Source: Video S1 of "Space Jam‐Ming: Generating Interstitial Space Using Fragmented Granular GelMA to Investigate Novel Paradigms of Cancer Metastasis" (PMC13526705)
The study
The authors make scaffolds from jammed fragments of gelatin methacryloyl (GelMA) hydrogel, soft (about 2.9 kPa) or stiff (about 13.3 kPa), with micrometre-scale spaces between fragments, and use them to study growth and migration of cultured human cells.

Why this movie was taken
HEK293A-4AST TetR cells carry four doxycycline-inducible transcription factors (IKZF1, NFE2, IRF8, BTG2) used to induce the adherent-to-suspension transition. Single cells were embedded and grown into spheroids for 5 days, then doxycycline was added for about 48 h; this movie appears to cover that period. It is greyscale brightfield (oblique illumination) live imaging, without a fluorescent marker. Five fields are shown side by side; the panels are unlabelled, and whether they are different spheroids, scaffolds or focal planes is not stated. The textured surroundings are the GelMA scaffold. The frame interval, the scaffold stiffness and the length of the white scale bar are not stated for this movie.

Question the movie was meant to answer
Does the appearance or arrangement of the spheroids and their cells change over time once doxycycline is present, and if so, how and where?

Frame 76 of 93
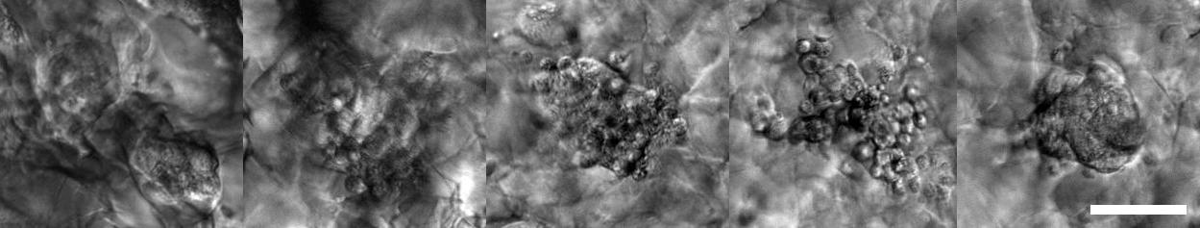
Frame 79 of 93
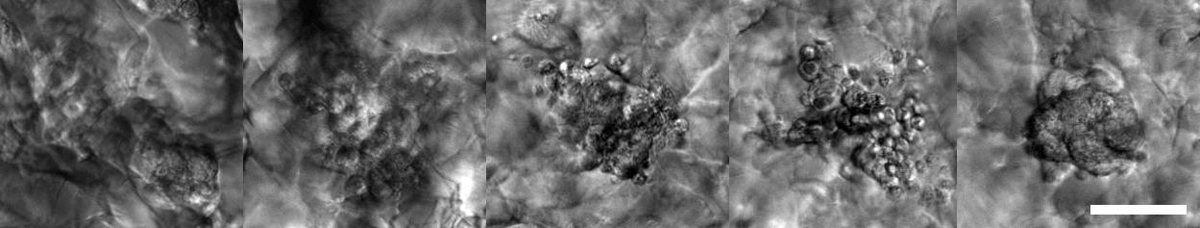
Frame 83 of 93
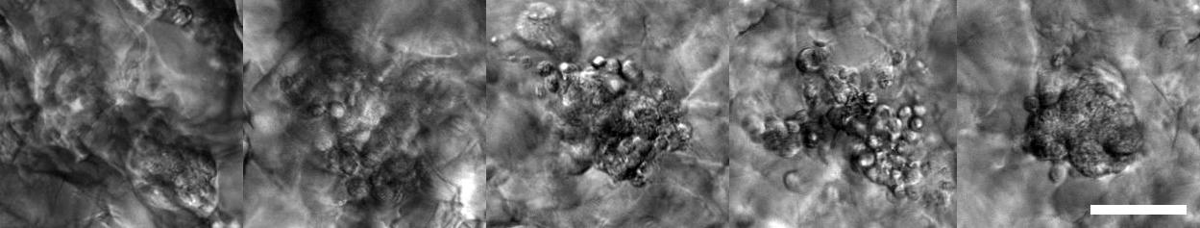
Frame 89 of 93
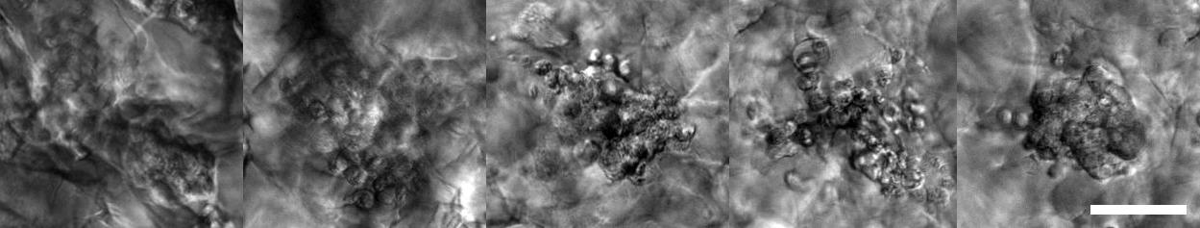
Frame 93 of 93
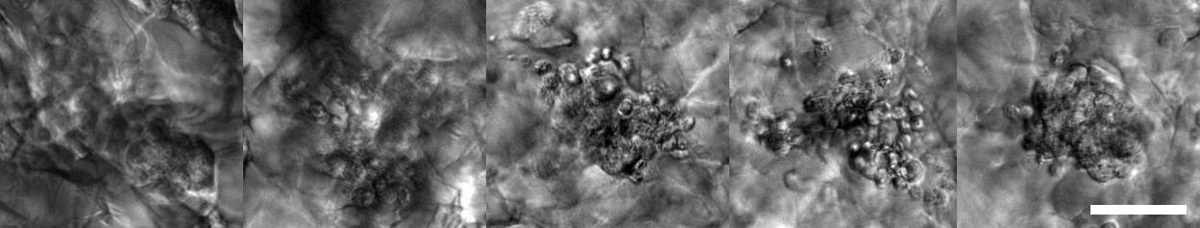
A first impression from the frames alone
Swelling thin-walled body encloses a compact refractile body, which ends up outside before the shell vanishes: possible cell-in-cell event. Seen: a thin-rimmed round body at the top of the column enlarges over frames 83-89 and holds a compact refractile body. Near the end that body is no longer inside, a similar sphere lies just outside the rim, and by frame 93 the shell is gone. Established knowledge: in other epithelial cells, loss of matrix attachment with cadherin contact retained promotes entosis, in which one cell enters a neighbour, sits in a large vacuole and can die or escape. The four factors are reported to create that combination: integrin adhesion falls while cell-cell contact is spared. Inference: this may be an inner cell in a growing vacuole that is later released. A necrotic or secondary-necrotic cell taking up water around a condensed nucleus is equally possible, as are overlapping cells in projection. If entosis occurs, confinement and the transition would set up cell competition as well as shedding.

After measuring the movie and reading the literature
A ballooning cell and a bright body
In one of five fields, one thin-walled cell swells to about 1.6 times its width while a bright compact body lies within its outline and then lies outside it; an overlapping neighbour of a dying, water-swollen cell is the likeliest reading, and whether one cell was ever truly inside another cannot be tested in this movie.

Neither enclosure nor death can be tested here: the movie has no label, no viability dye and no depth, and no doxycycline-free movie is supplied. What follows concerns 1 event in 1 field of 5.

After doxycycline the fourth spheroid breaks into rounded cells. Near the end, one at the top of a side column balloons: its thin rim widens from about 23 px (frame 80) to 38 px (89-91), then fades. A compact refractile body lies inside the outline in frames 84-90, jumps 13 px in one frame, and rests just outside in 92-93. The first reader's sequence is therefore real, and it avoids the movie's focus steps near 30, 54 and 78.

Its meaning is open. A similar refractile cell sat above the ringed cell in frames 66-79 and may be the later inner body, but frames 80-83 do not prove it. A check made on revision counts against my first draft: a second refractile sphere lies just below the rim in most frames 81-91, so bodies of this kind are seen together. Since bodies remain below at frame 91, the one outside is still more likely the inner one.

A granular neighbour shows how unsafe 'inside the outline' is: it appears inside the rim in 84-91, yet was there long before and remains at 93. The rim also stays round and equally wide after the refractile body is out. Against overlap, the body drifts with the growing shell for seven frames, and its shading is wider inside than outside.

A second clear balloon collapses at frames 28-33 in the same field, leaving a refractile body. None was seen in fields 3 and 5 in a survey of every fourth frame; fields 1-2 cannot be judged. The full sequence repeats in 0 of 3 other movies; S4 has a core in a ring that ends in granular debris.

Ballooning before lysis is known in 293T cells. I rate an overlapped, dying cell at about 40%, the cell's own remnant 30%, entosis-like entry and exit 20%, and mistaken identity or optics 10%. Inner cells do escape in entosis, 4 of 13 in MCF7, and spared contacts suit it; near-absent E-cadherin RNA speaks against the classic form.

The source text I searched reports none of this; its figures could not be opened. Two-colour z-stacks with a viability dye would decide.

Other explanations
1. Condensed nucleus or cell body of the swelling cell itself, left or expelled at rupture: about 30%. For: a refractile body is seen when the frame 28-32 balloon collapses at 33; the S4 core and ring break into granular debris at frames 79-81; the mismatch in shading width. Against: the neighbour above is no longer seen when the inner body appears, though 80-83 are unresolved; the rim is still intact at 91 with the body already out.
2. True cell-in-cell (entosis-like) entry, vacuole growth and exit: about 20%. For: the order of events; the immersed look; exit in 4 of 13 MCF7 entoses and a first stage of about 1 h, compatible if 93 frames span 48 h (about 31 min per frame, inferred); matrix contact lost with cell contacts kept in this system. Against: source E-cadherin RNA 0.02 to 0.01, N-cadherin 17.2 to 14.6, while tumour cells lacking E- and P-cadherin are reported unable to do this (abstract only; P-cadherin here unknown; another paper reports E-cadherin-independent entosis, abstract only); no host nucleus or cytoplasm seen.
3. Different bodies mistaken for one, or a lens or focus effect: about 10%. For: second sphere nearby, 13 px jump in one frame. Against: the lower body remains at 91; the rim widens steadily away from the focus steps.

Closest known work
Nearest: PMC5216131 (passages opened): membrane ballooning and lysis as secondary necrosis, in 293T cells and macrophages. Same: swelling clear shell, then loss. Differs: no second body inside or outside; death measured there, only inferred here.
PMC5624876 (passages opened): entosis stages and inner-cell exit in MCF7 and A431. Same: order of events if the cell-in-cell reading is right. Differs: cell type, and enclosure proved by electron microscopy.
PMC10061822 (passages opened): the same HEK293A-4AST system, anoikis resistance and spared contacts; the search terms entosis and cell-in-cell returned no passage on enclosure. Its anoikis resistance also speaks mildly against widespread death.
PMC8885815 (opened): ROCK-dependent transient entrapment and live exit, MDA-MB-231 in RPE1.
PMC10657445 (passages opened): swelling before membrane permeabilisation.
PMC4648412 (abstract passage only): cadherin requirement.
Left as new: only the setting, one ballooning event in an AST-induced spheroid in granular GelMA.

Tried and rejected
Claim that two refractile bodies are never seen together: tested and refuted, removed. Automatic circle fitting locked on to the body and debris; widths are by eye. A brightest-pixel tracker was captured by a scaffold fleck; replaced by a masked tracker. Kymographs agree with outward rim movement but give no depth. S4 ring appears abruptly between frames 59 and 60, so part may be focus halo. S2 vesicles (frames 54-58) lie in dense tissue and were not counted. S3 was seen at four time points only, at reduced size. Balloon survey used every fourth frame and could miss short events; it does show the known balloons at 30 and 82-90.

